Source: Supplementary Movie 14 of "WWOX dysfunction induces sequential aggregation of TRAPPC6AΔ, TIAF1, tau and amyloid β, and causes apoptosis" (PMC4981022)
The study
The authors use cultured cells, time-lapse microscopy and FRET to examine how WWOX, or separate parts of it, interacts with TPC6AΔ (an isoform of a vesicle-trafficking protein with a short internal deletion), and how the growth factor TGF-β1 affects this.

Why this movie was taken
It appears to belong to a set in which monkey kidney COS7 fibroblasts transiently overexpress TPC6AΔ together with the C-terminal SDR/D3 region of WWOX and are treated with TGF-β1 (5 ng/ml in the methods). The movie carries no descriptive caption and the paper's video numbering is inconsistent, so this assignment comes from a figure legend. Single panel, greyscale, apparently transmitted light; no fluorescent marker is visible, so protein location and binding cannot be read here. 40 frames; the printed clock, read as minutes:seconds:milliseconds, runs from about 0:49 to 1170:49 (about 19.5 h), or about 30 min per frame. When TGF-β1 was added relative to the clock is not stated. Scale bar 0.02 mm.

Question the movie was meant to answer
How do the cells and the space around them look over many hours under this treatment?

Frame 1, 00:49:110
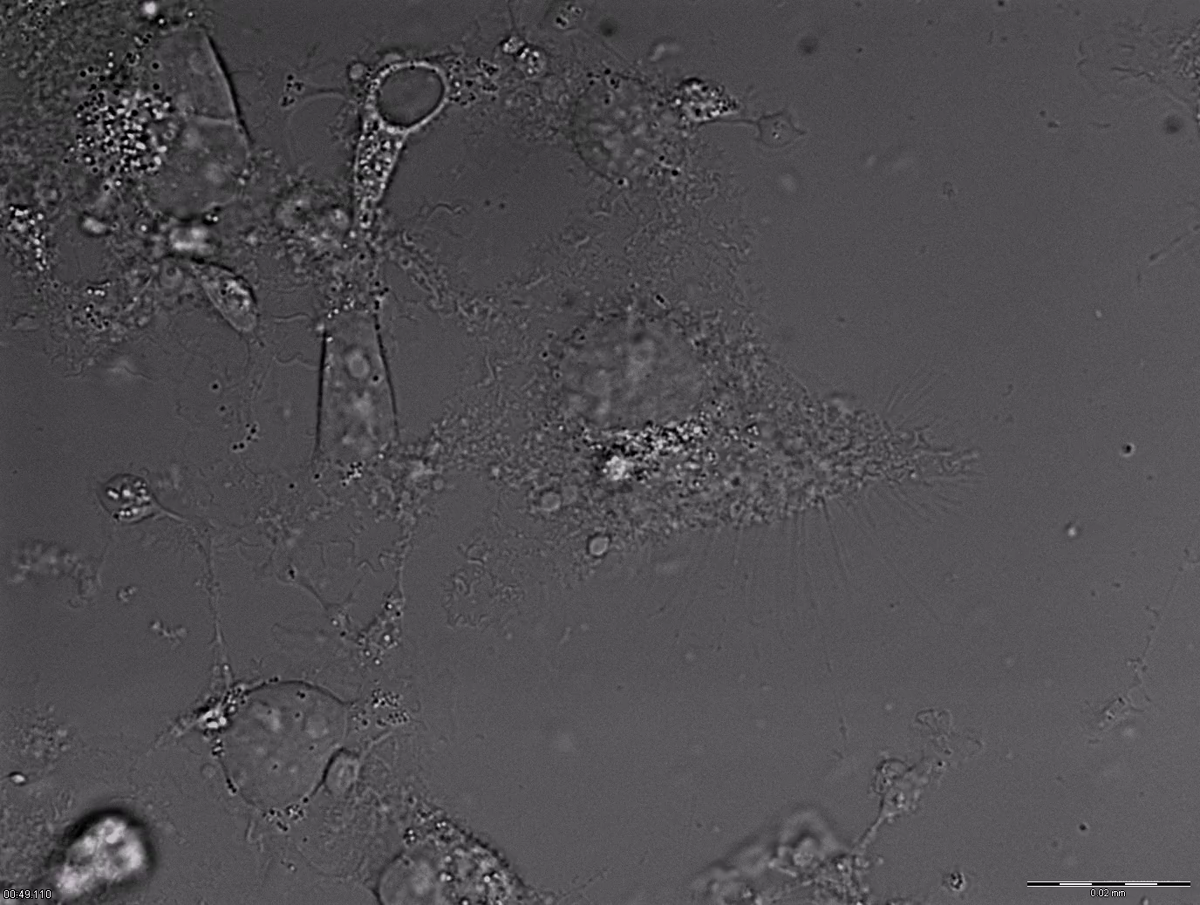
These are COS7 fibroblasts, adherent cells that spread by pushing out actin-driven protrusions and anchoring them to the substrate, while microtubule-based transport moves organelles and membrane between the cell centre and the edge. TRAPPC6A belongs to a complex that tethers transport vesicles. WWOX is an adaptor and tumour suppressor, and its C-terminal SDR/D3 region is probably overexpressed here with TPC6AΔ under TGF-β1, a cytokine that can alter adhesion, matrix deposition and survival. The experiment asks how cells carrying this combination, and the space around them, fare over some 19 hours. Contrast here comes from refractive differences, but a fluorescence movie of the same field (Supplementary Movie 13) shows the central cell as the bright expressor, with cytoplasmic puncta, and most neighbours near background. Which tagged protein it reports is not stated.

At the outset the culture is sparse and uneven in condition. The central cell is thinly spread and attached, with a large pale nucleus, refractile granules packed beside it (probably lysosomes or lipid droplets), and fine straight fibres along its lower margin and tapered end, which could be filopodia or retraction fibres. Its neighbours look less healthy: one narrow cell holds a vacuole-like body about 9 µm across, others are granular or drawn into thin processes, and a rounded, refractile cell may be dying or dividing. Transfection stress could explain some of this. The cell-free ground below the central cell is largely smooth, a useful baseline.

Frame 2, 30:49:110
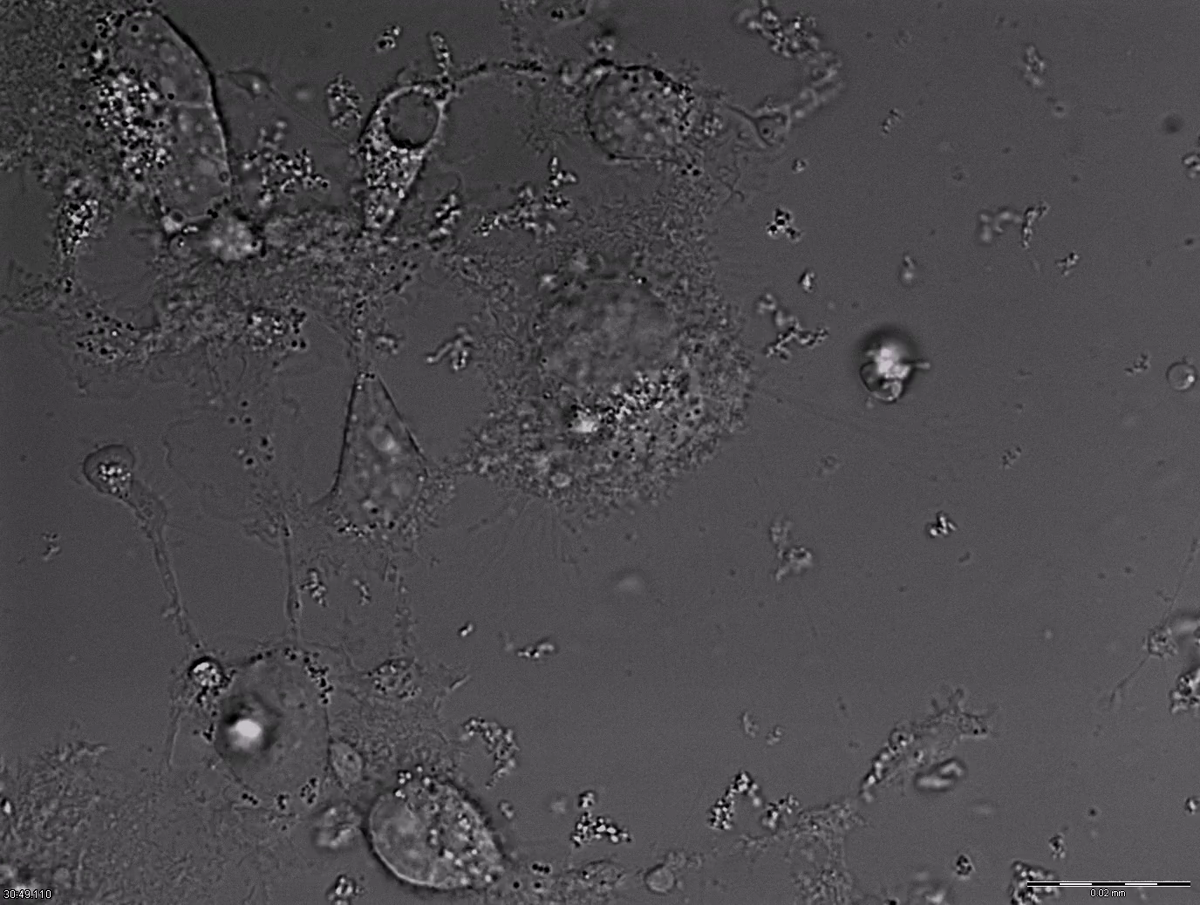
The central cell has let go of its pointed end and drawn it in by nearly 30 µm in half an hour, leaving a rounder cell with faint straight fibres on the ground it gave up. Those are probably retraction fibres: adhesions there failed while actomyosin pulled the edge inward. Its nucleus and perinuclear granules keep their arrangement, so this looks like shape change rather than collapse. To its left, a thin cell body holding nucleolus-like spots has changed from a trapezoid to a wedge with concave edges, suggesting that it now hangs from fewer attachment points. It lies in line with the vacuolated cell above and could be a lobe of it. The large vacuole-like body in that cell has shrunk to about 6 µm.

Grainy clusters a few micrometres across now dot the formerly smooth ground, including far from any cell. Such abrupt, scattered arrival suggests aggregates or debris settling from the medium, perhaps after a reagent addition, more than local secretion, though shed cell material or secreted protein remains possible. A rounded refractile body beyond the central cell, with a clear vesicle attached, is probably a dead cell or fragment that drifted in.

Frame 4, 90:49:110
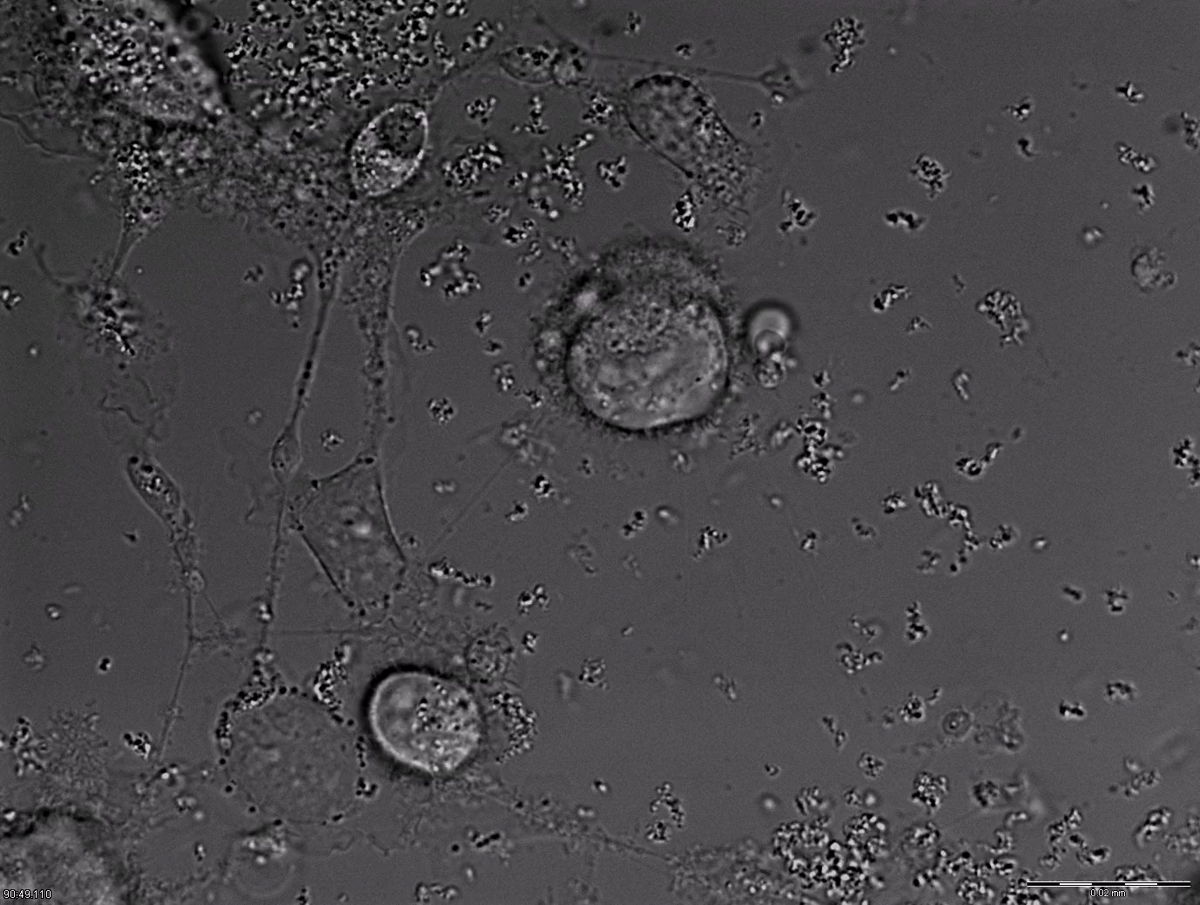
The central cell has gone from pulling in one end to rounding up altogether. Its spread margin contracted from about 33 to 23 µm across, first becoming a compact disc and then a thick, strongly refractile body ringed by short spiky fibres. Adhesions are probably being released all round while cortical actomyosin tightens. The nuclear outline is now obscure here, but in the matching fluorescence movie (Supplementary Movie 13) a dark nuclear shadow persists inside the already rounded cell. The nuclear envelope is therefore probably intact, which favours stress-induced rounding or early detachment over mitotic rounding, without excluding prophase. A lower neighbour has likewise changed from teardrop to sphere.

Other cells remain anchored: the wedge-shaped body became polygonal below a lengthening stalk, and a kinked process nearby straightened into a taut, beaded strand, as expected under tension. Clear vesicles have settled a few micrometres from the central cell, probably carried in with the refractile body seen earlier.

The granular clusters kept multiplying across bare ground, with dense fields beside the upper cells and near the lower edge. This continuing build-up weakens my suggestion of an abrupt arrival and favours sustained settling or aggregation; a cellular source remains unproven.

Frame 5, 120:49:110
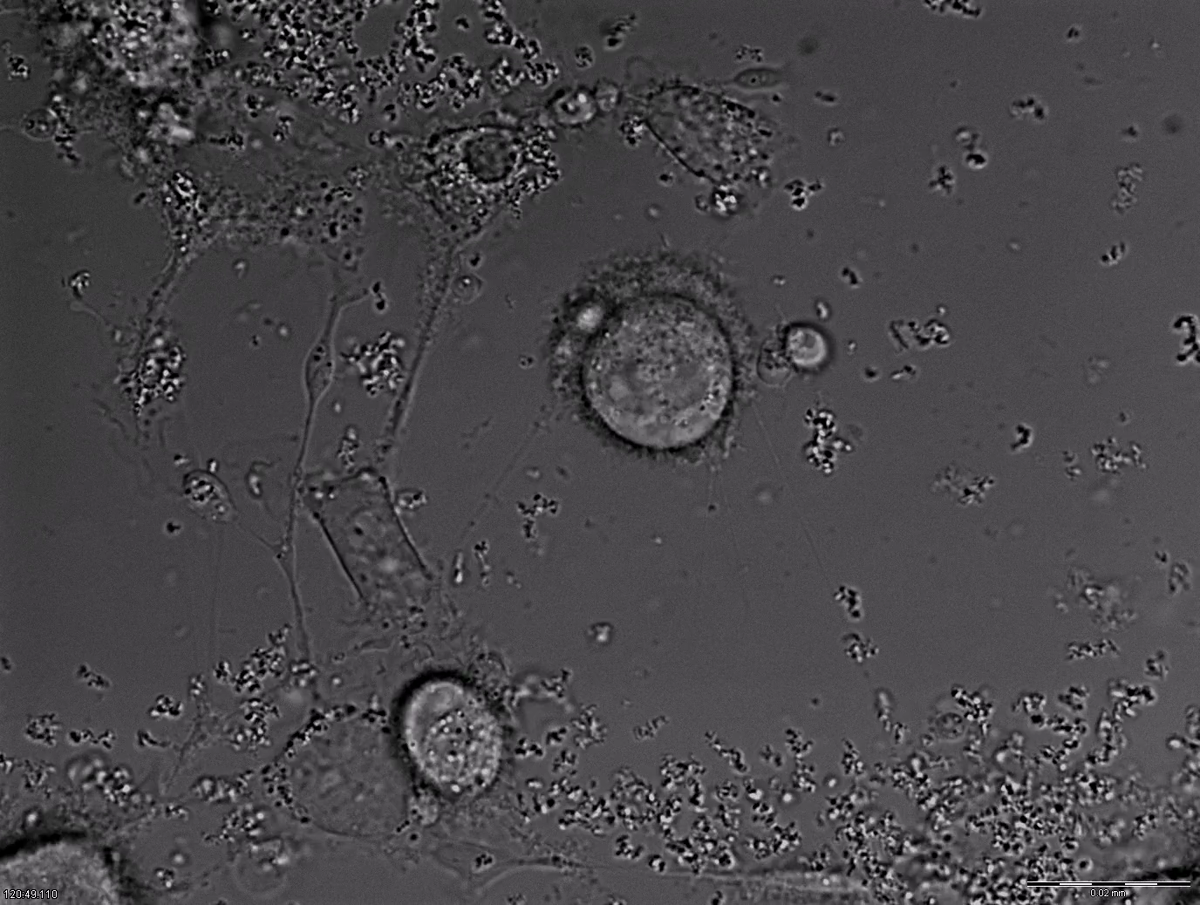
The granular clusters are loose enough to be redistributed between frames. The ground below the central cell has largely cleared, while a dense band has gathered above the lower cell margin and clusters still crowd the upper cells. This weakens my picture of steady build-up across bare ground. Medium flow, capture by sticky cell surfaces or matrix, or fresh aggregation could explain it, and microbial growth cannot be excluded by appearance.

The central cell remains round and undivided about 30 minutes on. It still holds a ruffled fringe, and fine straight fibres, probably retraction fibres, reach across the cleared ground, so it remains tethered. No chromosomes or cleavage furrow are resolved; arrested mitosis and stress rounding both remain possible.

Its neighbours are reshaping. The bright oval upper cell has become broader and granular around a central vacuole or nucleus, the stalk above the polygonal cell has thinned, and the swelling on the taut strand lies about 12 µm higher, consistent with movement of cell contents or a small cell body along it.

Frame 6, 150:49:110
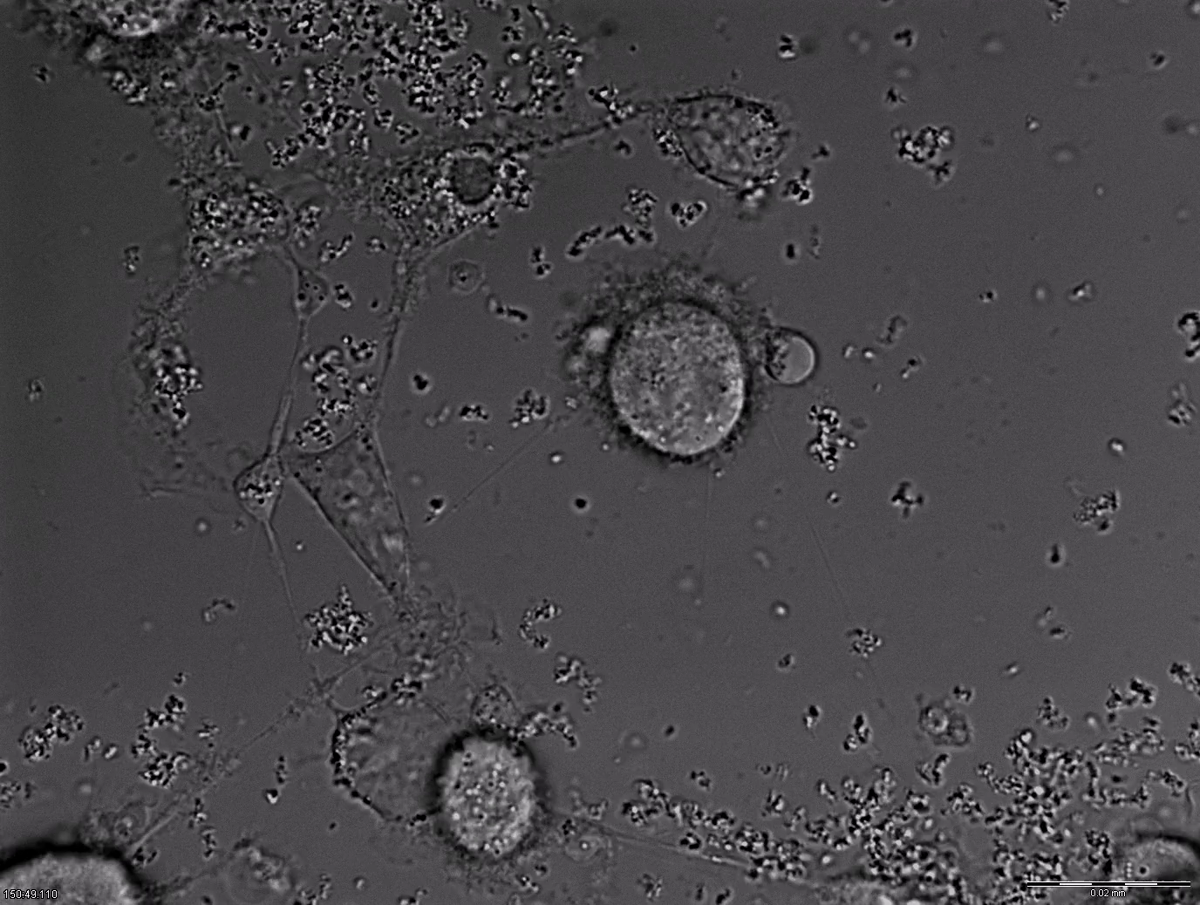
The network of anchored cells is being pulled into new lines of tension while the rounded cells stay round. The polygonal cell has narrowed from a block to a wedge whose tip points into the fibrous meshwork above the lower round cell. The round cell and the flat sheet beside it have shifted sideways together by roughly 7–9 µm, but only the round cell moved away from the wedge, so stretch between opposing attachments is possible and the wedge's own contraction could equally taper it. The swelling on the taut strand has advanced another 10 µm or so in the same direction, and the side-linked small body now sits on the strand, which suggests migrating or reeled-in small cell bodies more than organelle traffic.

The central cell, still tethered by its fibres, remains undivided about an hour after rounding. The clear body now pressed against it was lying a few micrometres off before, so it is probably a free vesicle or fragment that stuck to the cell rather than a bleb. Division is less convincing but not excluded.

The lower granular field has thinned while granules now line the sheet's margin, favouring capture by sticky cell edges or matrix.

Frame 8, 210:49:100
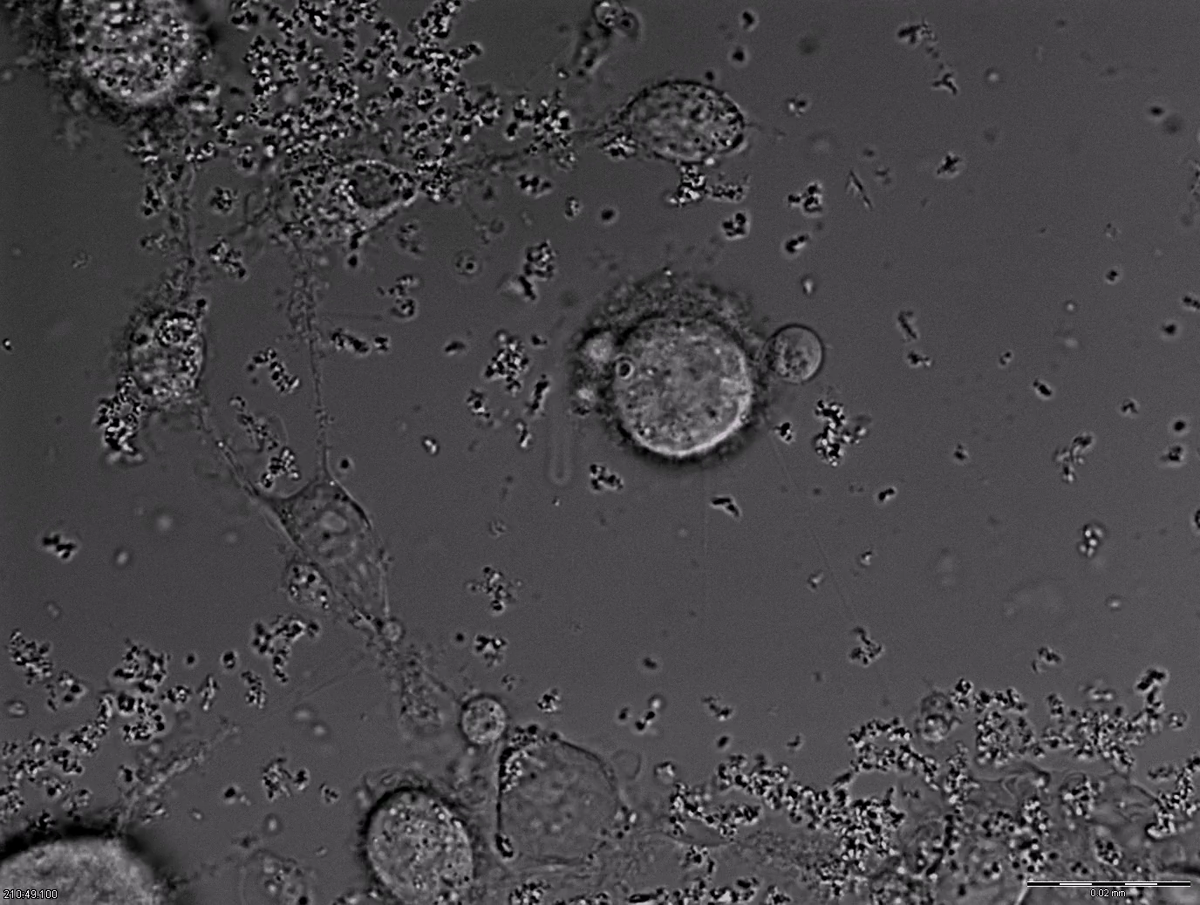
The anchored cells are contracting and repositioning, so tension in the network is being rerouted. The granular upper-left cell has lost the spread sheet beneath it and shifted about 18 µm down into a compact oval. Its strand now runs down past the left side of the polygonal cell, and the small body that had joined the strand slid about 13 µm along it toward that cell's lower tip, while the swelling that had been climbing is no longer distinct. A small cell body slipping along a re-angled, contracting strand fits better than directed transport. The polygonal cell shows a clear nucleus with a probable nucleolus, suggesting interphase.

The lower round cell and flat sheet have parted, by about 10 µm one way and 20 µm the other, so their earlier joint movement did not mean a lasting attachment.

The central cell remains undivided about two hours after rounding, with rounded bodies, probably blebs, on the side away from the attached vesicle. Normal mitosis is now less likely than arrest or stress-induced rounding, though blebs alone do not establish death. A fine fibre still appears to tether it.

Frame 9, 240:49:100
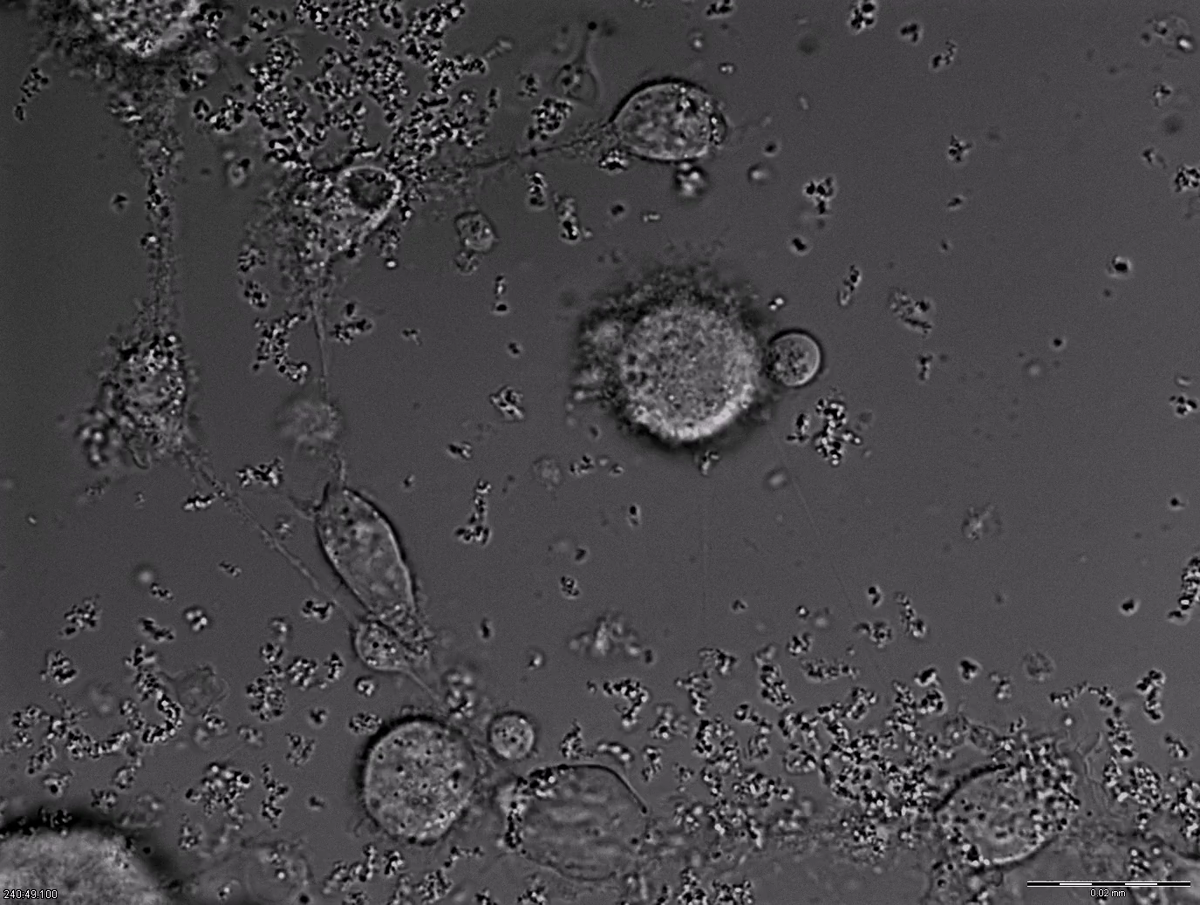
Contraction has now reached the polygonal cell, the clearest spread interphase cell of the last frame. Its broad, thin body has become a smooth, thick spindle about 20 µm long and 9 µm wide, and the nucleus is no longer distinct. It has pulled away from its left-hand corner but stays fixed at both ends, so adhesions along its sides probably failed first while cortical actomyosin drew it onto its remaining axis.

The strand from the granular left cell stayed straight beside the contracting spindle, so the two are mechanically separate along most of their length. The small swelling on it has slid another 12 µm or so down the strand, supporting a small mobile cell body.

The lower round cell has moved up about 8 µm, and among the right-hand granules a cell now shows a thick, curved edge, possibly another one retracting. The central cell remains undivided about 2.5 hours after rounding, with a more ragged fringe, which further weakens normal mitosis; death is still unproven.

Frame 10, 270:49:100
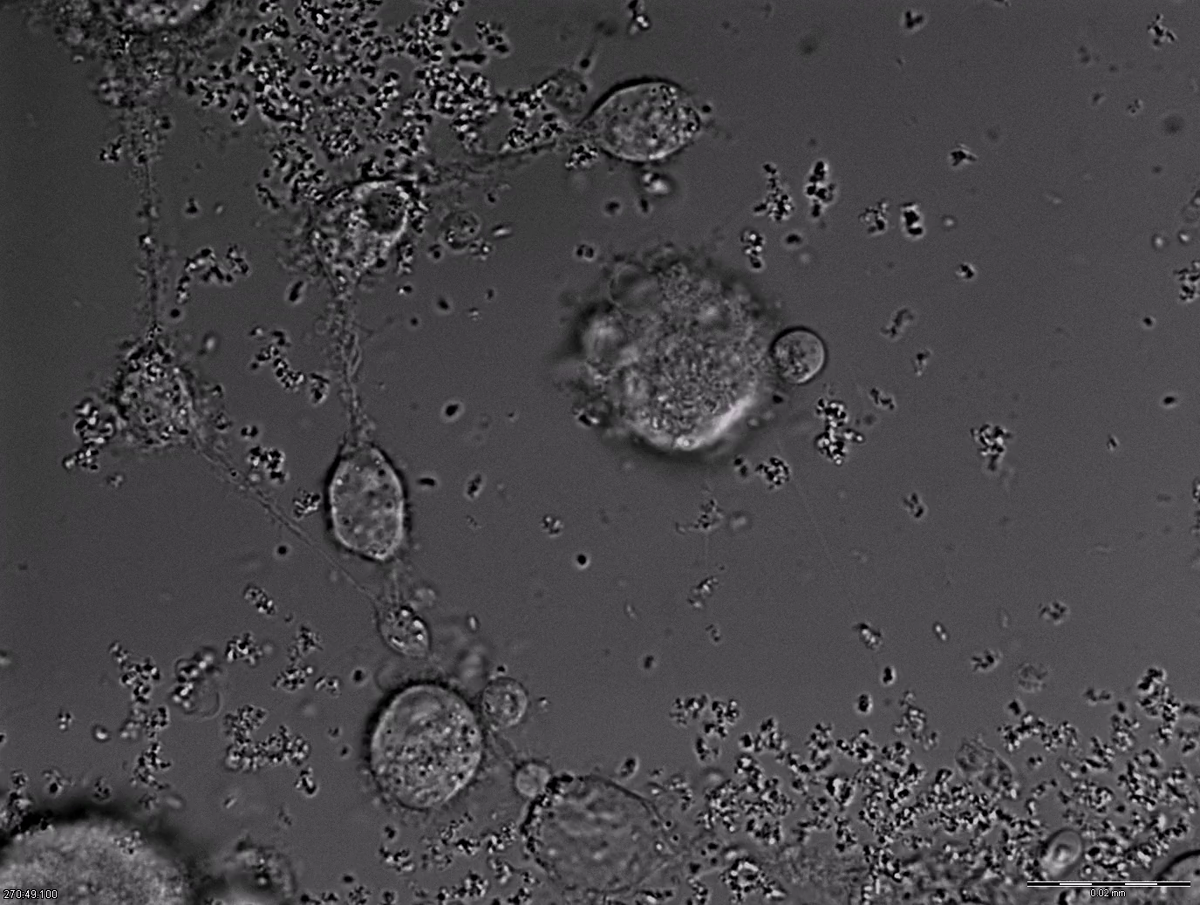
The spindle-shaped cell has lost its hold at the lower end and recoiled toward its upper one. Its body has shortened to about 15 µm and moved up some 6 µm, leaving only faint fibres, probably retraction fibres, between it and the small swelling. The swelling stayed roughly in place on the left cell's strand, so the two were only loosely joined. The stalk above is now a thicker, braided bundle running to the vacuolated upper cell, which has itself drawn its granular skirt into a compact oval. Failing adhesions under sustained contractility probably explain both.

The central cell, undivided about three hours after rounding, has stopped shrinking and begun to swell or slump. In the fluorescence of the same field its body widened from about 17 to 20 µm, and here its refractile rim survives on one side only, with larger rounded bulges opposite. Swelling precedes membrane rupture in several forms of necrosis [PMC10657445], so injury now fits better than normal mitosis. Most of the fluorescent protein is still inside, so rupture has not yet shown.

The thick-edged right-hand cell is no longer where it was, so it moved or detached; I cannot confirm retraction.

